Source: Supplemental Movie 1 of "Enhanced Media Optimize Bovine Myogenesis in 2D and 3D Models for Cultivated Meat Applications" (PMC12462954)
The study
The authors isolate myoblasts from cow muscles obtained at slaughterhouses, grow them in culture and compare media for turning them into multinucleated muscle cells (myotubes): a conventional low-serum medium, and media containing small molecules that act on cAMP, TGF-beta and GSK3 signalling.

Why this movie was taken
It shows a live 2D culture of myotubes derived from Musculus obliquus externus abdominis (MA) myoblasts in the conventional differentiation medium (2% horse serum, no bFGF, no small molecules). Companion movies show the small-molecule media. The frames are a single greyscale, phase-contrast-like field without fluorescent markers. The cultures also contain mononucleated cells, including fibroblast-like ones. Related still images are from day 10, but the day of this movie is not stated. There are 97 frames; the frame interval, duration and scale are not given, and no clock or scale bar is visible in the frames supplied.

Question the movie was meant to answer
Do myotubes in this medium show any contractile movement during the recording, and if so, where and in what pattern?

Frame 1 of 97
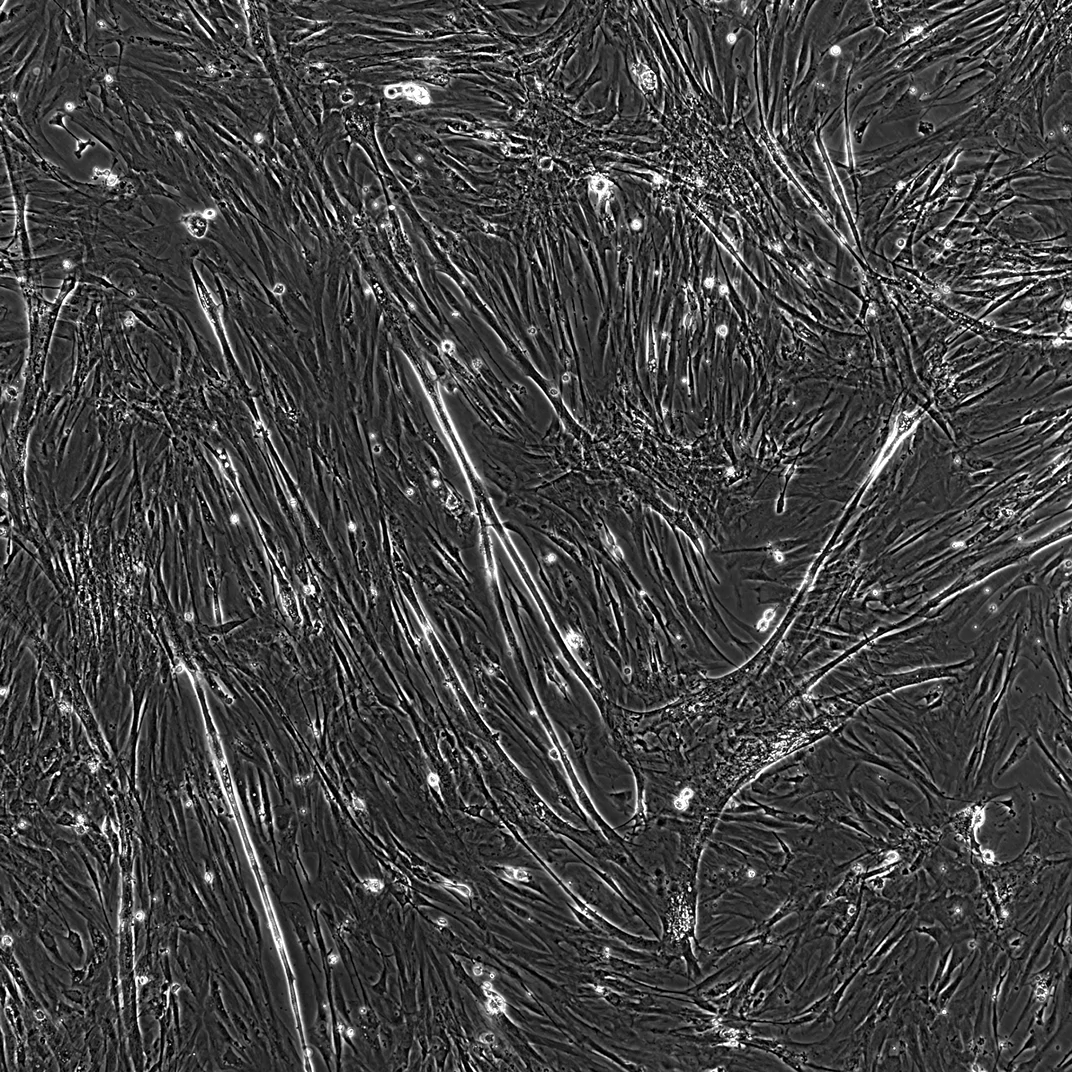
Serum withdrawal has pushed this bovine culture out of growth and toward muscle. In myogenic cultures generally, myoblasts leave the cell cycle, align and fuse into multinucleated myotubes, which then assemble actin and myosin into sarcomeres. Contraction requires more than fusion: the membrane must depolarise, the sarcoplasmic reticulum must release calcium, and ordered sarcomeres must shorten against firm attachments. Cultured myotubes can twitch spontaneously once this machinery is mature, so movement would be a functional readout of maturation in the conventional medium.

Fusion has probably already occurred here. Several long, thick, smooth-edged cells, highly refractile in phase contrast, run far beyond the length of their neighbours, as expected of myotubes, although their nuclei and striations cannot be resolved. Some lie side by side, and a broad, granular, multi-armed structure joins several strands; it could be a branched myotube or a cell aggregate under tension. Most of the layer is thin, spindle-shaped cells in swirling, aligned tracts, either unfused myoblasts or fibroblast-like cells, which shape alone cannot separate. Scattered round, bright cells are probably detached or dying.

The taut, straight strands suggest static tension, which is not a twitch. One frame cannot show whether any cell contracts; that needs reversible shortening or tugging of neighbours in later frames.

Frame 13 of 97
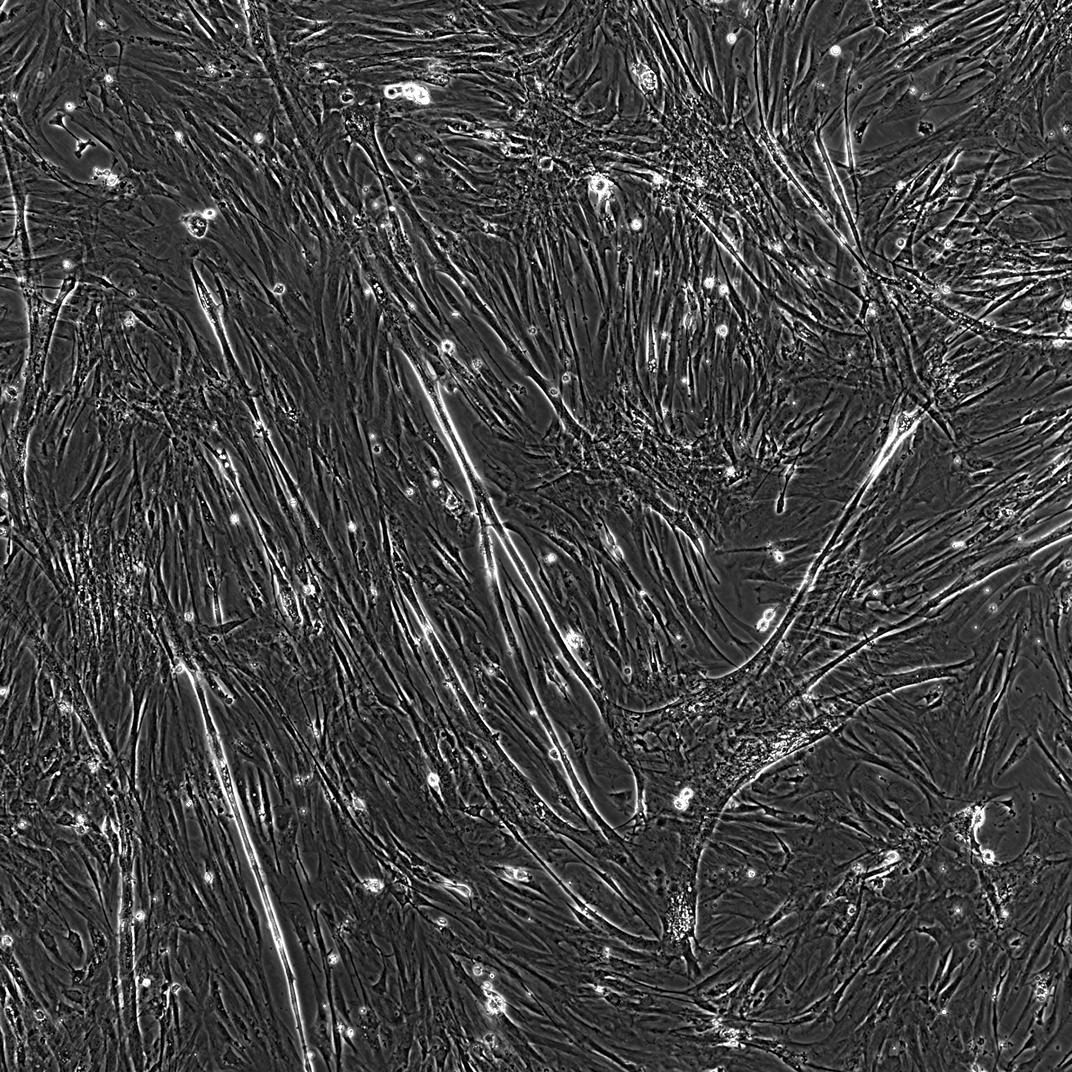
The myotubes stay mechanically quiet over this interval. The long paired myotubes, the thick strand running into the branched granular structure, and that structure's other arms all keep their length, curvature and attachment points in every frame, and the spindle cells beside them are not tugged. A twitching myotube would shorten and recoil, dragging its neighbours with it, so no cell here shows that cycle.

The strands remain straight, which fits steady tension held by adhesions and resting actomyosin rather than calcium-triggered shortening. Quiet cells could lack mature sarcomeres or calcium release, or could be competent but not spontaneously excited; the images cannot separate these.

The only motion is in the medium above the layer. Round bodies, many of them blurred because they lie above the cells, glide steadily in one shared diagonal direction while the adherent cells stay put. They are probably loose cells or debris carried by slow flow, since muscle pull would reverse and would move the cells around it. The spindle cells have not crawled or rearranged, so the interval is probably short compared with the hours over which such cells migrate and fuse, and this stillness says little about whether differentiation is continuing.

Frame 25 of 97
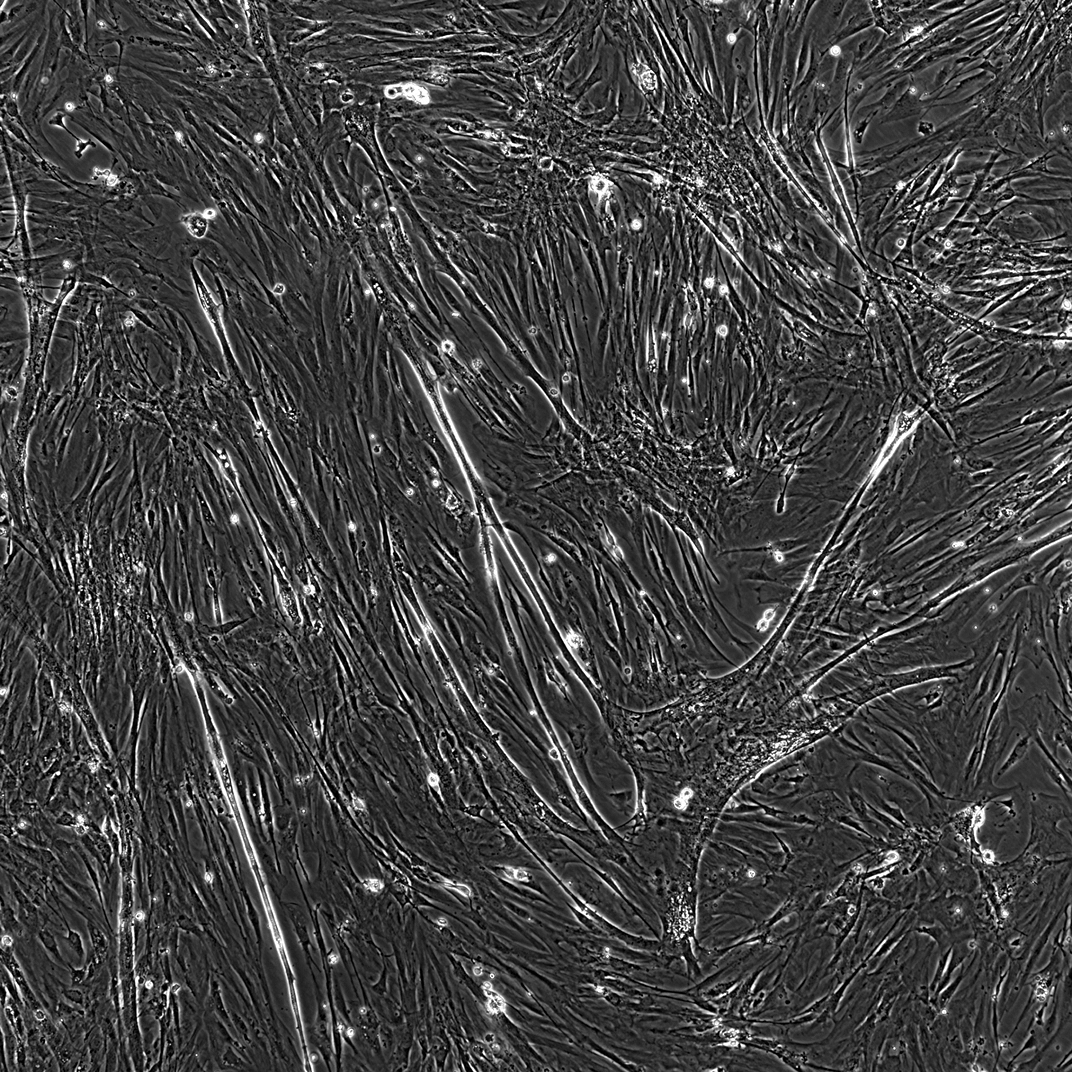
The myotubes remain quiescent, with no contraction or relaxation in any frame of this interval. The most informative cell is the thick strand that crosses a sparsely populated gap to reach the branched granular structure. With few neighbours to brace its sides, even modest shortening there should pull on its flared end or deform the structure it joins, yet both ends and the strand between them hold their positions to well under one per cent of the strand's width. The long paired myotubes and the spindle cells around them are equally still.

This second quiet stretch argues against frequent, regular twitching, because no frame catches a displaced myotube; only a twitch completed between two successive frames, or one too slight to move the cell's edge, could escape. Loose bodies above the layer keep gliding the same way as before, past myotubes that do not respond. Sustained straightness needs only steady adhesion and resting tension, so it does not show that sarcomeres are working. Whether these myotubes are structurally immature or merely unexcited remains open; stimulation or calcium imaging would be needed to tell.

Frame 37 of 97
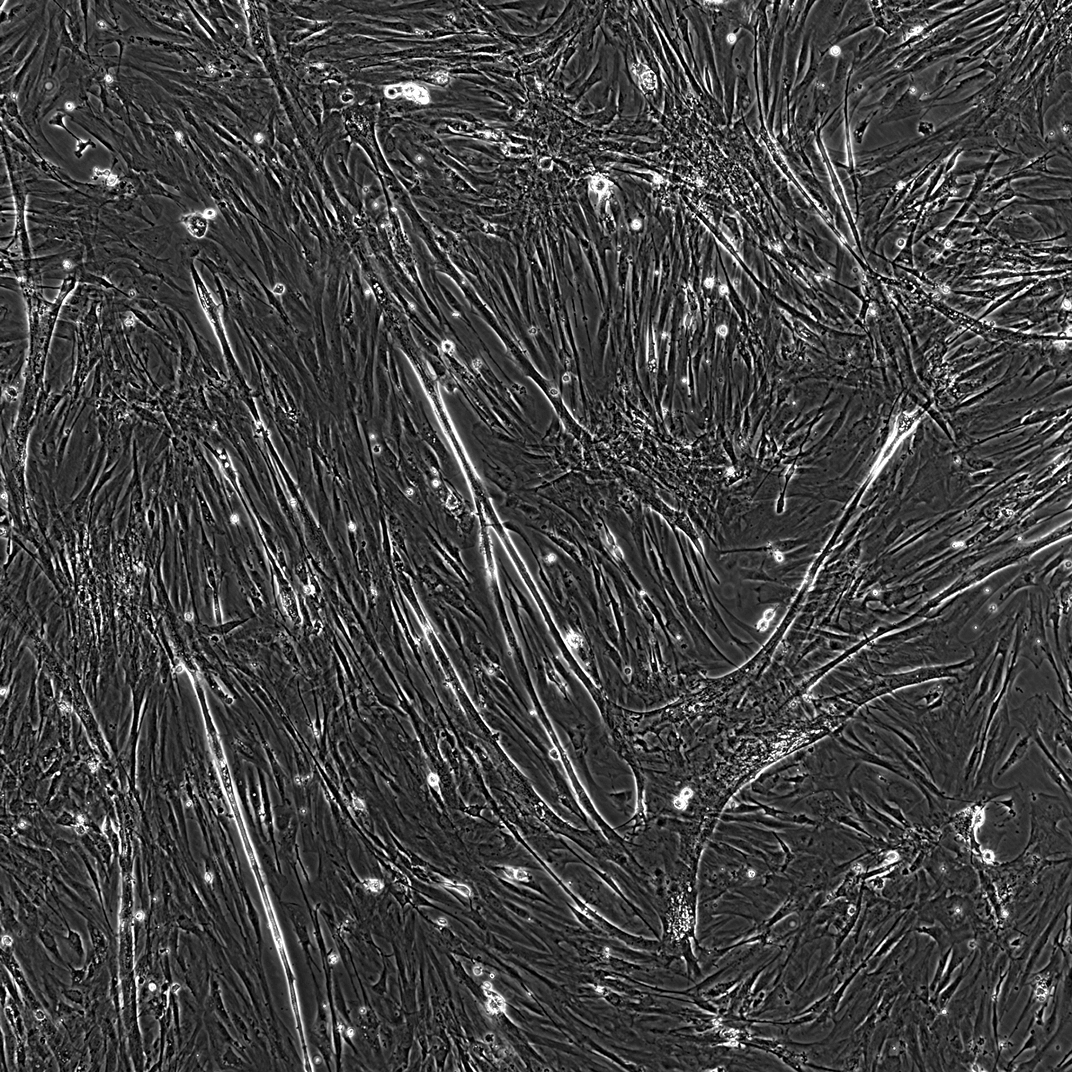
The myotubes still show no contraction. Through this third quiet stretch, the strand spanning the sparse gap keeps its length and its flared end stays anchored, while the granular structure it joins is not drawn in and released. The long paired myotubes and the spindle cells beside them are just as still, so no hidden shortening is being passed on to neighbours.

The absence is shared by every recognisable myotube, including those lying far apart. That argues against one poorly placed or over-braced cell being the reason, and suggests a condition common to the culture: probably incomplete sarcomere or calcium-release machinery, or membranes that rarely fire without a nerve or pacing. Stillness cannot choose between these. Nor does it show that the medium prevents contraction, since only part of one field's recording has been seen and brief or very small twitches remain possible.

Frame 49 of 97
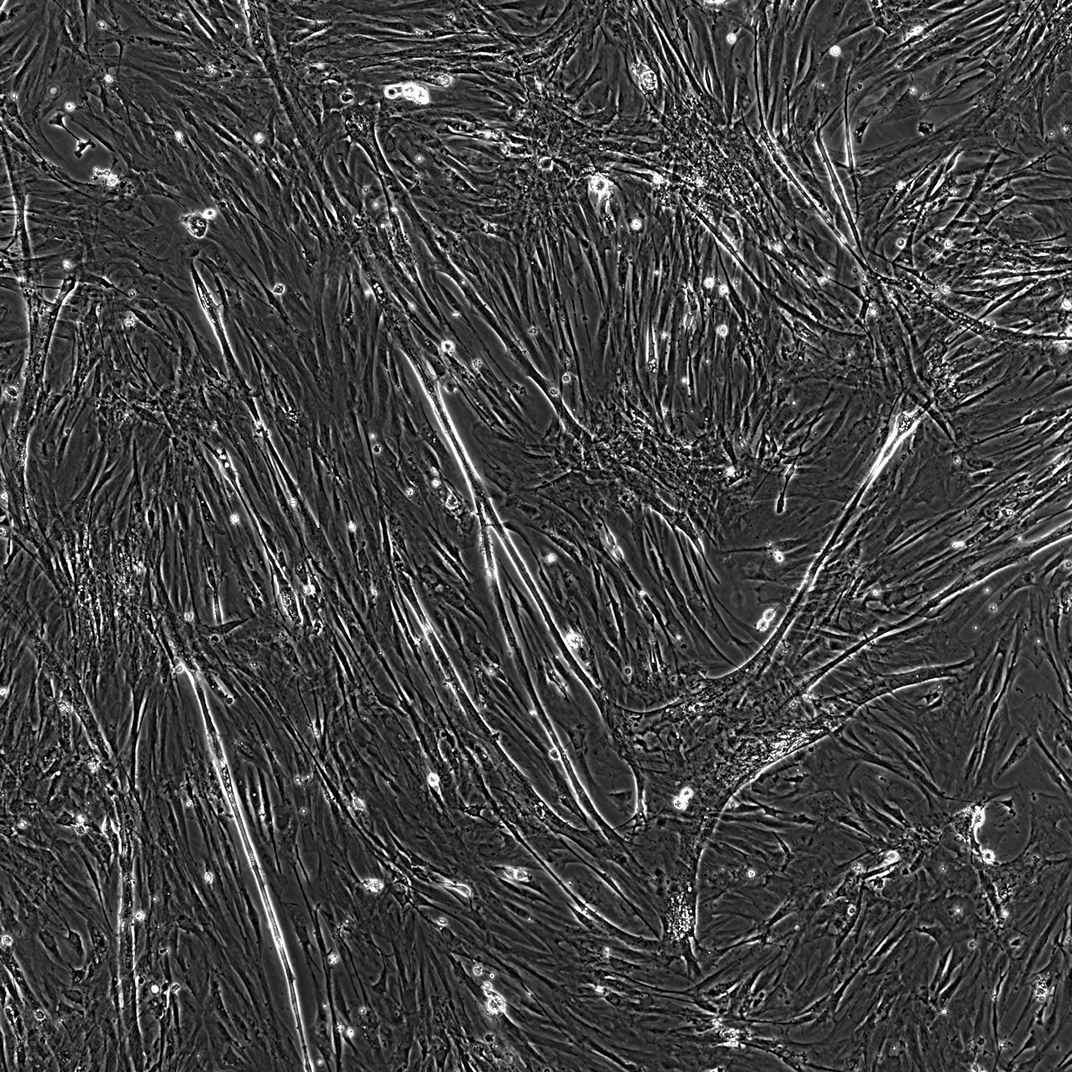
The myotubes remain mechanically silent to the midpoint of the recording: none shortens and recoils, and the strand across the sparse gap still holds both its flared end and its junction with the granular structure in place. The rounded cells lying against or near the myotubes add a useful check. They are probably only weakly attached, so a twitch beneath or beside them should jostle them, yet the pair beside the gap-spanning strand keeps its position and orientation.

Stillness in both the myotubes and these loosely held neighbours makes repeated, sizeable twitching unlikely here, though it cannot exclude isolated brief events or shortening too slight to move the membrane. The resting tension that keeps the strands straight is evidently balanced by their attachments, as there is no slow retraction or detachment either. Nothing new separates immature contractile machinery from competent but unexcited myotubes.

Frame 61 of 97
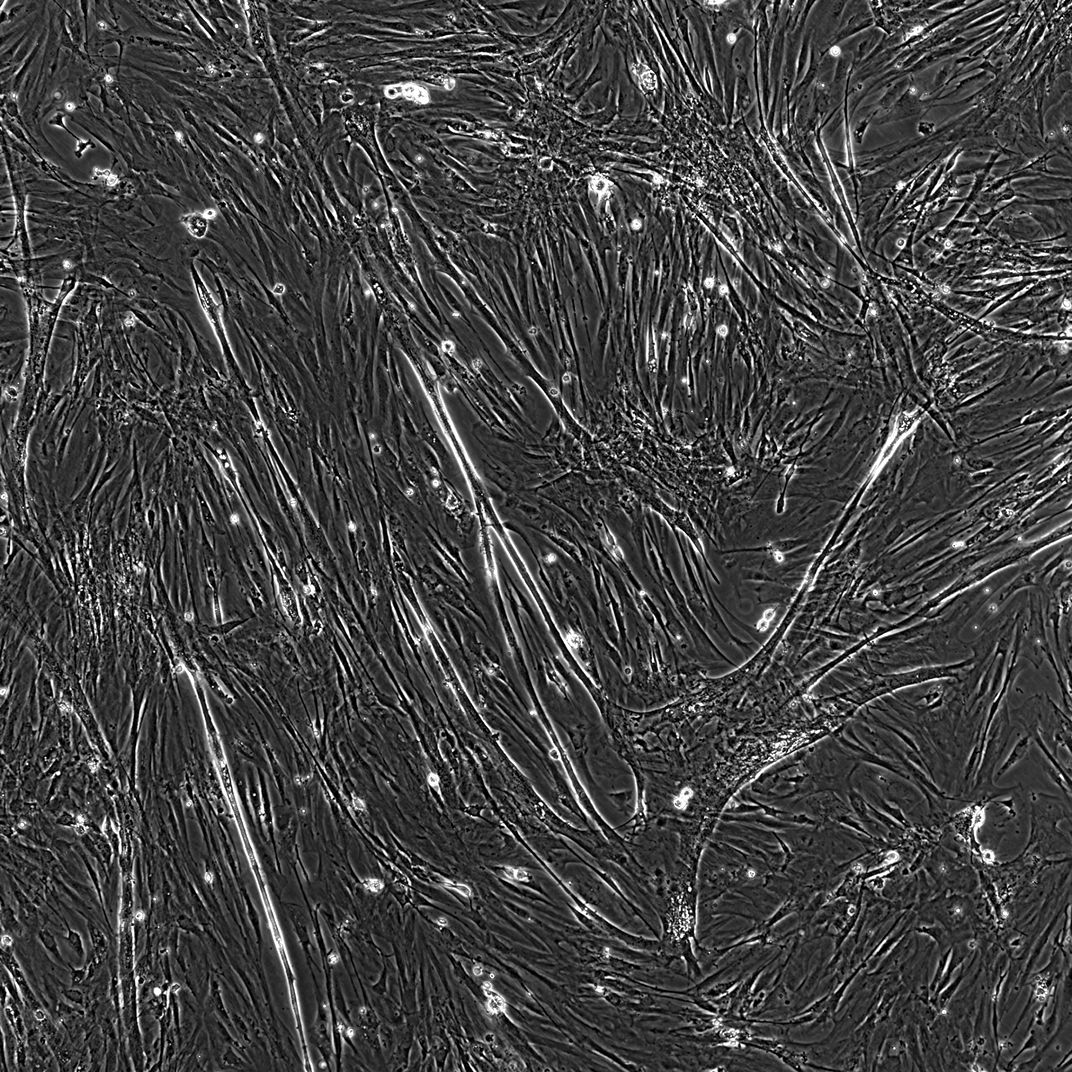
The myotubes stay mechanically silent past the midpoint. The gap-spanning strand keeps its length and its flared anchorage, the granular structure is neither drawn in nor released, and the long paired myotubes and the rounded cells near them hold their places. No myotube shows a shortening-and-recoil cycle, and no slow shortening accumulates either, so neither twitching nor a sustained contracture is evident.

Myosin may still be generating the steady tension that keeps these cells taut, because force that is fully balanced by adhesions produces no movement. What is missing is a visible phasic rise and fall in that force, which in contracting muscle follows each calcium release and reuptake. Another still interval makes regular spontaneous activity less likely in this field, but adds nothing to tell unfinished sarcomeres or calcium-release machinery from competent myotubes that are not being excited.

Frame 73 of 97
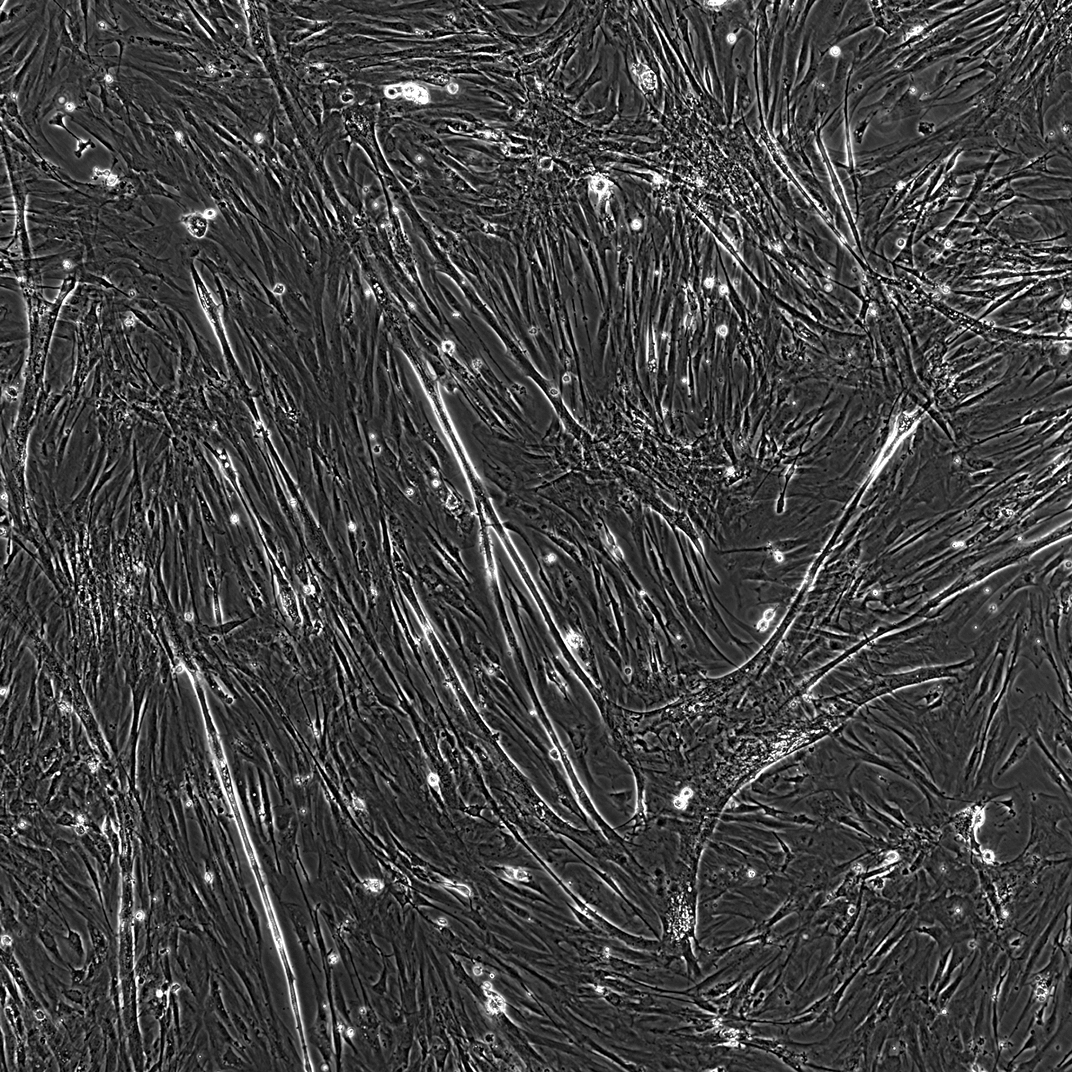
The myotubes remain mechanically silent. No myotube completes a shortening-and-recoil cycle at any point in this interval: the gap-spanning strand keeps its flared anchorage, its junction with the granular structure does not move, and the long paired myotubes stay in register with the spindle cells beside them.

A small round body near the bright upper cell cluster moves by about half its own diameter, and it is not alone: loose bodies across the whole field have been gliding in this same direction since the recording began. This one started hazy and has sharpened as it travelled, so it is probably settling toward the layer while the medium carries it. Adherent cells beneath these bodies do not move, which rules out both muscle pull and a shift of the whole dish.

With about three-quarters of the recording covered, regular, sizeable spontaneous beating looks unlikely in this field. Twitches briefer than the gap between frames, or very small ones, remain possible, and the stillness still cannot tell immature contractile machinery from competent myotubes that are not being excited.

